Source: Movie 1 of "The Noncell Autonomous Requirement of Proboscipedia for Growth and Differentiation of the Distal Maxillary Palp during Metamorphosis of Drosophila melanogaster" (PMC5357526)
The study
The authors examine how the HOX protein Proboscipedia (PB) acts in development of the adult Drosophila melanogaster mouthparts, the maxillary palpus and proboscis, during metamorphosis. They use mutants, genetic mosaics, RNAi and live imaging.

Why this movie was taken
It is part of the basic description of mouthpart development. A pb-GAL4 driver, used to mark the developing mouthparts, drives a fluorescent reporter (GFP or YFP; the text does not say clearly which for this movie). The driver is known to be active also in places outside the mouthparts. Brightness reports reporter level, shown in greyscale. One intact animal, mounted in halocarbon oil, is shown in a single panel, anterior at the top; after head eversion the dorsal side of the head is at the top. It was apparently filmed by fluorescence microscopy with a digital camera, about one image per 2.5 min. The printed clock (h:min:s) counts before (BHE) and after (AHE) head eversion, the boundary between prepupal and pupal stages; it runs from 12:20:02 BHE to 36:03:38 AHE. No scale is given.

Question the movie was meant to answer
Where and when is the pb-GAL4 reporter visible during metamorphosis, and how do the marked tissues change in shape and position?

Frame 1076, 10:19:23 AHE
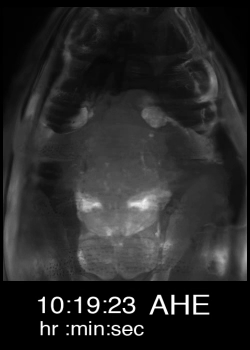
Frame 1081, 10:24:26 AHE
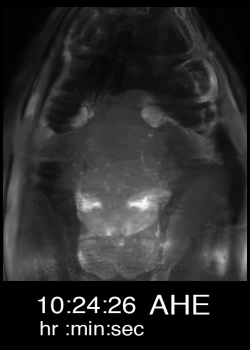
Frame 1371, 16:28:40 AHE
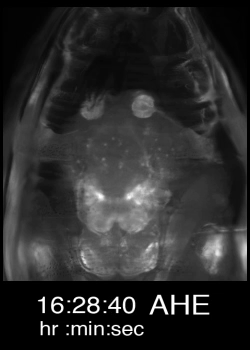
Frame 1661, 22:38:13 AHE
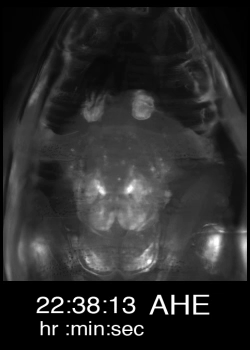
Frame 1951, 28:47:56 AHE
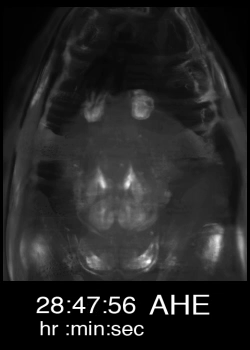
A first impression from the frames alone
Palp turning and labial midline clefting share one time window, as if a single morphogenetic movement separated the two mouthpart fields. Seen: at 11:04 AHE the palp patches lie transversely on one undivided labial mass. By 12:30 the rear midline is notched and the patches tilt. By 15:17 two lobes stand apart and the patches are oblique, with a dim band between palps and lobes. The patches then steepen and draw inward until about 24:54. Inference: one withdrawal or tension change may both pull the palps inward and split the labial mass, so that maxillary and labial territories separate mechanically as well as by identity. Independent shaping of each field in the same hours would look similar. No cell or force is measured.

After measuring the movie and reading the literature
Lip splitting and palp gathering overlap, not locked
In two of two filmed fly pupae the lower-lip tissue splits into two lobes while the bases of the neighbouring palps move inward, but the split came about three hours earlier in one animal than in the other although the palps moved on the same schedule.

No test of cause was possible: there are no cell tracks, cuts or perturbations. The measurement that bears on the proposal, relative timing, came out against it.

After head eversion the fly pupa turns paired primordia into a proboscis and two maxillary palps. The first reader saw bright palp patches turn while the labial mass split, and proposed one movement for both. The overlap is real in 2 of 2 pb-GAL4 animals. In the main movie the rear edge of the labial mass is smooth until about 9 h; its midline then moves forward, giving a notch of 4 px at 11-12 h and 10-11 px at 15-19 h. Confocal Movie 2 shows the same two lobes, and the patches converge in both.

Lock-step timing holds in 0 of 2. Measured in the same way, palp convergence is half complete at 11.0-11.3 h in both animals, but the notch is half open at 13.1 h in the main movie and 10.2 h in Movie 2. The cleft follows the palps in one and leads in the other. Two other Movie 2 measures, less clean, gave a larger lead (12.4 h, outer palp edge) and none (about 10 h, unmasked centroid). Wide-field and confocal optics differ, so the 3 h gap is approximate, and two animals cannot show normal variation.

The turning is not a single rotation. In the main movie the forked patch loses its rear-lateral arm around 13-15 h and the computed axis changes sign with threshold. Later steepening looks real but continues to about 27 h, past the cleft plateau. The authors place the bright spot in the maxillary socket, pushed dorsally during distal palp differentiation.

The antennae also converge, half-way at 8.4 h in the one animal measured, as the authors describe in words. In a head gathering to the midline, overlap between neighbours is weak evidence for a specific link. Overlapping but separately timed shaping is the best reading; that remains an inference.

The paper pictures the lobes (Figure 2 B, L, M) without describing the cleft. PMC8580299, opened in part, already reports the pb territory separating into palp subdomains from about 9 h. Searches of an openly licensed subset found no account of cleft timing relative to palps. What is left as new is a rough two-animal clock. Cell tracking in several animals and a cut between the fields before about 7 h AHE would decide.

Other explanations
1. One mechanical movement or tension change pulls the palps inward and splits the labial mass (about 7%). For: overlap in 2 of 2 animals; midline edge moves forward as patches come inward. Against: order reverses between the 2 animals; antennae also converge; patches continue after the plateau. The decisive tests (cell tracking, laser cut, one-field block) cannot be run.
2. The apparent turning near 14 h is mainly a change in which arm of the patch is bright, plus palp growth (about 60% for that sub-question; compatible with the best explanation). For: axis changes sign with threshold; rear-lateral arm fades (1 animal). Against: smooth steepening after 15 h.
3. Depth, tilt or whole-head movement explains everything (about 10%). For: wide-field single view. Against: lobes recur with clear outlines in confocal Movie 2; midline and lobe edges move differently, so a rigid shift in the image plane cannot make the notch. Tilt can still bias angles and the notch clock.
4. Fading debris unmasks a pre-existing cleft (about 8%). For: debris is present and could delay the visible notch in the wide-field movie. Against: the midline edge advances steadily in both kymographs.

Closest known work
Nearest opened paper besides the source: PMC8580299 (passages read; its movies and figures not seen). pb-GAL4>GFP live imaging: the territory begins as a broad band and 'then separates into symmetric dorsal-anterior subdomains corresponding to anlagen of the maxillary palps from ~9 to 56 hours after head eversion'. Same: palp and proboscis fields separating in these hours. Differs: the passages read give no midline labial cleft, timing comparison or mechanical cause.
PMC5357526 (source, opened): palp growth, dorsal displacement, antennal migration; no cleft description or coupling.
PMC5533456 (abstract listing only, a check, not opened): a Notch-dependent actomyosin fold separates fields in the antenna; same kind of idea, other tissue.
PMC9836018 (listing only, checks, not opened): eye-antennal disc origins.
Left as new: a rough clock for labial clefting relative to palp convergence in 2 animals.

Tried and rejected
Wrong windows and frame interval in a check, discarded; the clock gives about 1.263 min per frame. Largest-blob angles broke when the patch split; replaced by a moving window and a threshold test. Right-patch angles wrap by 180 deg after 17 h, so the angle onset values in a check are unused. Simple notch detectors failed at 12 and 14-15 h in the main movie and in Movie 2; replaced by path tracking. My first comparison set an inner-edge or weighted-centroid measure in the main movie against an outer-edge measure in Movie 2; it was not like for like and was replaced by a check. The tracked outer palp edge in Movie 2 runs close to the labial outer edge and may not be independent. The pb-mutant panel of Movie 3: the wg-GAL4 V still steepens, but the legend is mislabelled and the labium cannot be outlined; not used as proof. No cell tracking was possible at this resolution.

